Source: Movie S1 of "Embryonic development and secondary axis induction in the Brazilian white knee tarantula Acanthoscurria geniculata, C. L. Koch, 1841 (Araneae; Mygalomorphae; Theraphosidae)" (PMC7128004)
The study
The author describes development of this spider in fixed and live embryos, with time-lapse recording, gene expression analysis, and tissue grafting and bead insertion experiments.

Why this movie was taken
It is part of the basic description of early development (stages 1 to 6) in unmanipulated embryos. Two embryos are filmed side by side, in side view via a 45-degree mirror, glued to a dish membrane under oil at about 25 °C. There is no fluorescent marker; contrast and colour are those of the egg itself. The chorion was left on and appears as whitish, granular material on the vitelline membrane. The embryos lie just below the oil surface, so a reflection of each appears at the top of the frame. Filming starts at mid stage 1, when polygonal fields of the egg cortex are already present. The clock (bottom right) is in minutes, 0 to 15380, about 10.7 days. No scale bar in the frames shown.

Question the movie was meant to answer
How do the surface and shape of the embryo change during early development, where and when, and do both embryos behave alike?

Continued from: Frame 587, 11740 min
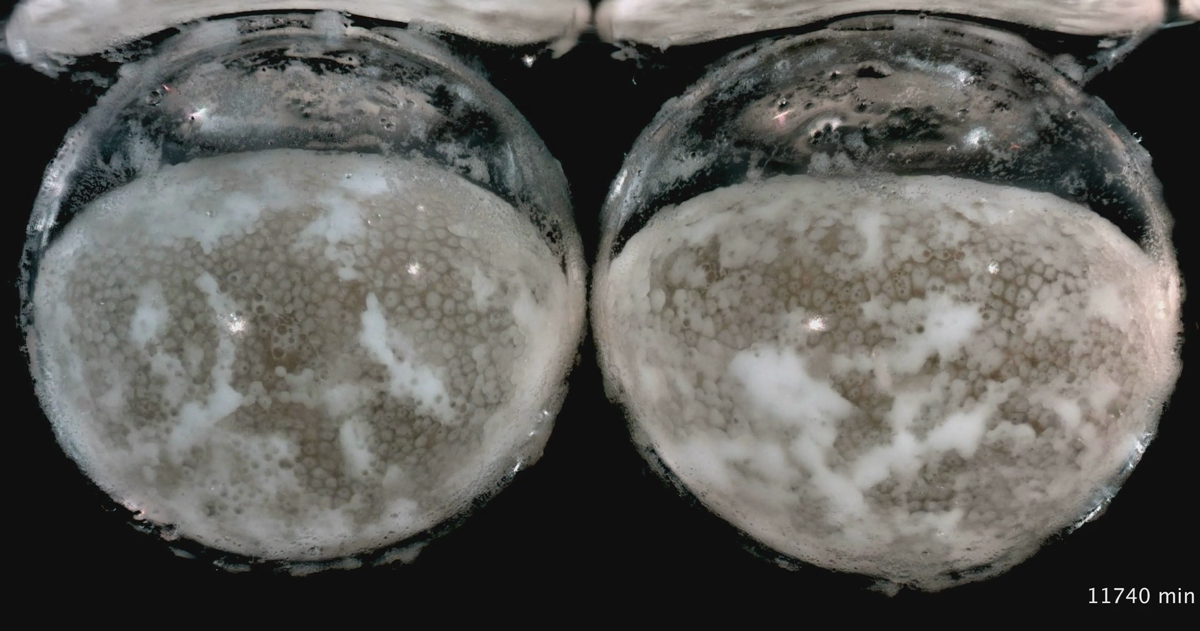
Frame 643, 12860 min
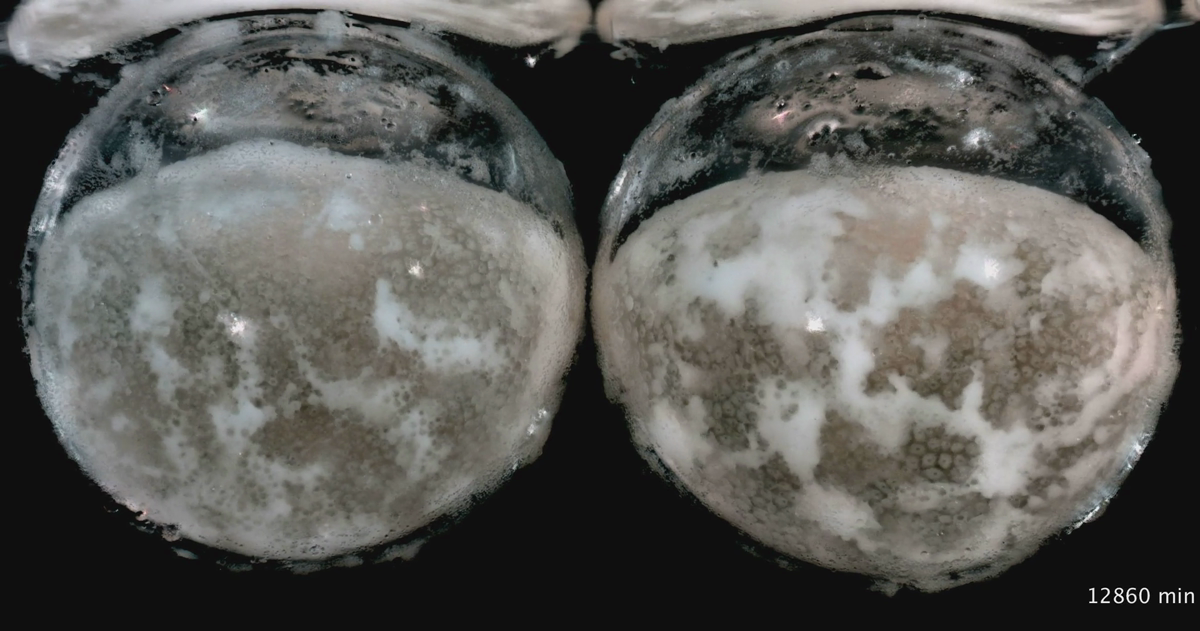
Both embryos are probably gathering cells toward the top to form the primary thickening, the centre of the future germ disc. In the second embryo, the small units and whitish cell groups beside them climb together by nearly a third of the egg's width, mostly after about 11940 min, while the vitelline membrane stays put. Material near both side edges climbs too, and near the top it also closes in from left and right, which simple turning of the egg would not produce. In the study's top view of the same species, whitish cells likewise stream inward from all sides into a central thickening, so convergence is the better reading, although some turning may add to it.

As a tract of distinct units nears the second egg's top, it turns smooth by about 12660 min, consistent with division or compaction of cells. In the spider Parasteatoda the disc forms by such condensation, as cells shrink and extrude yolk (PMC4982120). Below it, larger polygonal units with dark centres stay sharply outlined, resembling an epithelium with nuclei, though neither is proven. Curved folds appear on one flank, suggesting the surface is buckling.

The first embryo shifts less, but its upper units also blur, and a low, off-centre bulge rises from its smooth top by 12660 min, probably the thickening itself or the first sign of a cumulus. No disc border is visible.

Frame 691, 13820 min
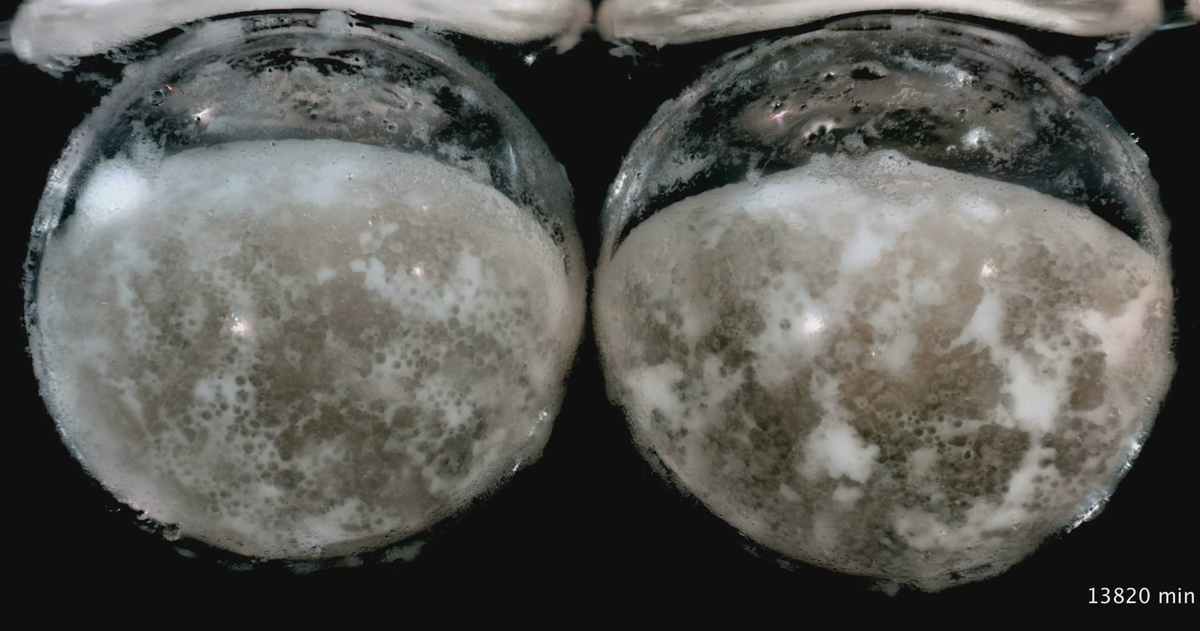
The first embryo is now probably breaking its radial symmetry. The low bulge on its top whitens and sharpens by about 13180 min, then travels steadily to one shoulder, reaching it by 13820 min, a path of about a fifth of the egg's width. Neighbouring pale patches drift mainly upward and hardly sideways with it, so a turning egg cannot explain this. A migrating cumulus fits best. In the study's top view of this species, a similar white mass leaves the primary thickening and crosses to one side. In Parasteatoda, the cumulus moves from the disc centre to its rim and acts as a BMP-secreting organiser of the dorsoventral axis (PMC5574703).

The second embryo raises a similar small bulge by about 13340–13500 min, roughly 700–800 min later, and it has not clearly left the top. Its surface is still climbing toward the top, so cells are probably still joining the thickening.

Both tops become smoother and paler, probably as cells condense into a germ disc, though no rim is sharp. Lower down, the second embryo's polygonal outlines fade, and dark round spots stand out against pale material in both eggs, probably yolk droplets under a thinning, stretched cell layer.

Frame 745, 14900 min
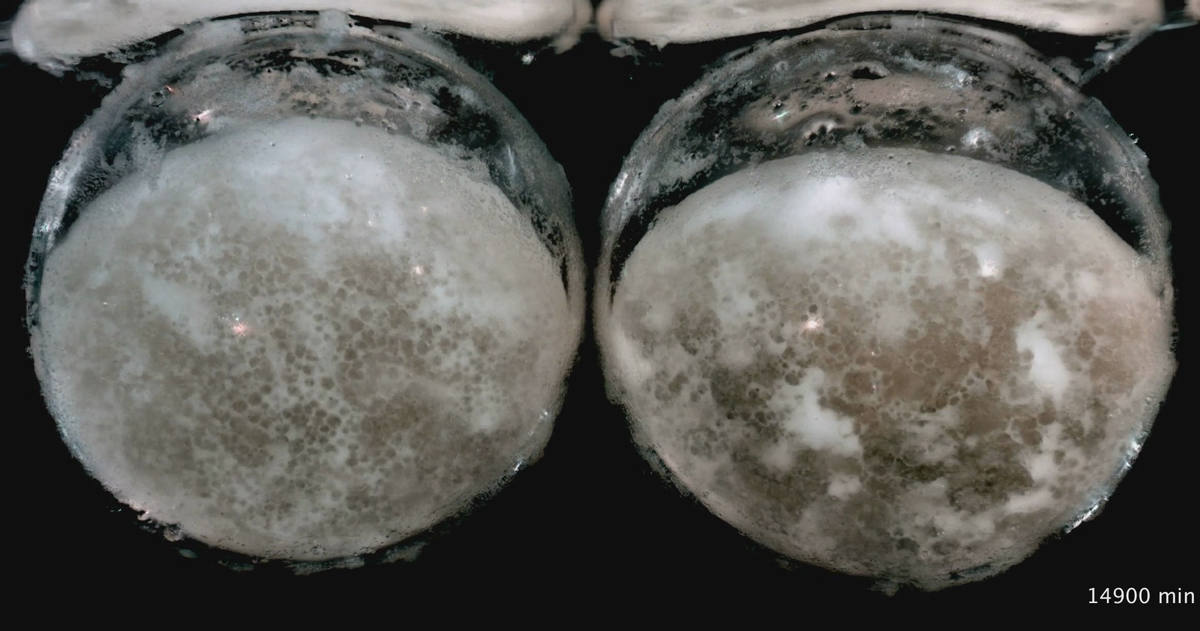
The first embryo's cumulus has probably reached the germ-disc rim and is now dispersing. Its compact mound flattens at the shoulder by about 14180 min, spreads into a lobed pale area on the flank by 14340 min, then breaks up, leaving only faint patches by 14900 min. From about 14340 min the visible surface slides away from that shoulder, by about a tenth of the egg's width. In Parasteatoda the disc opens and a dorsal field forms once the cumulus reaches the rim (PMC5574703), so expansion of thin tissue on the cumulus side could drive this shift. Turning of the egg about its upright axis remains possible, and no opening edge is visible. The egg's top rises and rounds as dark yolk globules become more evenly spread below it.

The second embryo repeats the sequence later. Its bulge edges sideways along the crest, grows and whitens by about 14540 min, then shifts down toward the viewer and flattens by 14740 min, becoming a broader pale patch by 14900 min. This supports the cumulus reading. Its sideways movement is toward the same side as its sibling's, so the headings differ only in part, and two eggs cannot show whether the dorsoventral direction is free of mounting effects.

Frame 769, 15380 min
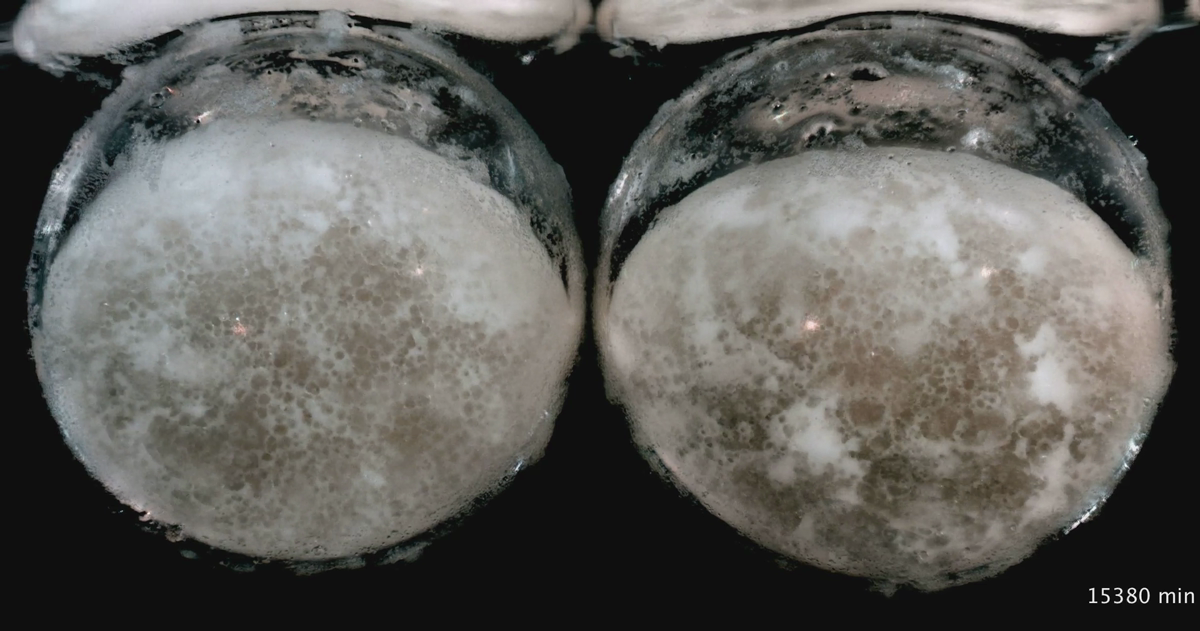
The first embryo's germ disc is probably losing its radial symmetry, an early step toward a germ band. From about 15140 min its highest point and dense pale cap edge toward one shoulder, while the opposite shoulder sinks slightly and dark yolk globules show through more widely beside the cap. In other spiders, the disc opens after the cumulus disperses, and embryonic cells shift away from an expanding, thin dorsal field. Here the flank below the cap drifts downward while the opposite flank hardly moves. The egg is therefore not simply rolling from one shoulder to the other, which would carry that flank upward; spreading or uneven stretching of the surface fits better, though turning about another axis could contribute. No disc edge or segment is visible to decide.

The second embryo's broad pale patch breaks into smaller, fainter pieces, repeating its sibling's dispersal, now some 800 min behind. Its top barely changes shape, though its surface, which had climbed until about 14600 min, now drifts slightly down and globules spread more evenly below. The two embryos thus end on a similar course but out of step, before any recognisable germ band.

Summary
Each embryo contracts, turns a yolk-filled egg into a surface cell layer, then probably builds a germ disc and breaks its symmetry. At 0 min, polygonal cortical fields show no embryonic axis. From about 660 to 1940 min, pale patches brighten from below and distort these fields, probably as energids near the cortex. The translucent upper cortex then pulls away from the vitelline membrane and collapses onto the dense yolk, mostly by about 2620 min, opening the perivitelline space. Over the next days, mounds give way to smaller units, probably through energid division: staggered in the first embryo, but in concerted bouts near 4500, 6500 and 7900 min in the second. A fine, blastoderm-like layer, with bands of whitish cells, covers much of the visible surface by 11100 min in the first embryo and later in the second. After a shared downward drift from about 9000 min, cells converge on the top, strikingly in the second embryo after 11400 min, probably forming the primary thickening. A whitish bulge, probably the cumulus, leaves the first embryo's top and disperses at one shoulder by 14900 min; the second follows later. By 15380 min the first embryo's cap is asymmetric, possibly as its disc opens, but no germ band is recognisable.

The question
The movie answers partly. It clearly shows that the whole visible surface is remodelled: scattered patches and a contracted top (0 versus 2620 min), patchy subdivision (8060 min), a fine layer with a smoother top (12860 min), then a paler, rounded top over exposed yolk globules (15380 min). The bulge's displacement is best seen between 13180 and 14900 min. Both embryos follow the same sequence, but the second lags by several hundred minutes at most steps, and local patterns, the synchrony of subdivision and the extent of upward movement differ. With two unlabelled embryos seen from one side, the movie cannot establish cell boundaries, disc margins or cumulus identity, or separate turning of the egg from cell movement in every phase.

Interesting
1. The apparent cumulus heads to a shoulder in one embryo; in the other it moves toward the same side and then toward the viewer. In both it starts near the top, where cells had converged. Gravity or the settled yolk may help place the disc, but whether the dorsoventral direction is free cannot be judged from two embryos. Filming many embryos in different orientations, with cumulus markers, would test this.

2. The second embryo subdivides in bouts 1400 to 1900 min apart, whereas the first changes more continuously, and large yolk-coloured fields stay open for days in both. Energids may share a division clock more tightly in one egg, while local yolk delays partitioning. The rhythm is clear, the cause uncertain. Nuclear and membrane labelling in live or staged fixed eggs would distinguish these.

3. Contraction begins soon after the pale patches appear, and only the translucent cap collapses. In Parasteatoda, contraction accompanies completion of the blastoderm (PMC4982120); here it comes days before a fine cell layer, so contraction need not await one. Arriving energids, tied to the cortex by strands, might trigger or pull on it. The order is clear, the link speculative. Cutting the strands, or inhibiting actomyosin or nuclear division, could test it.

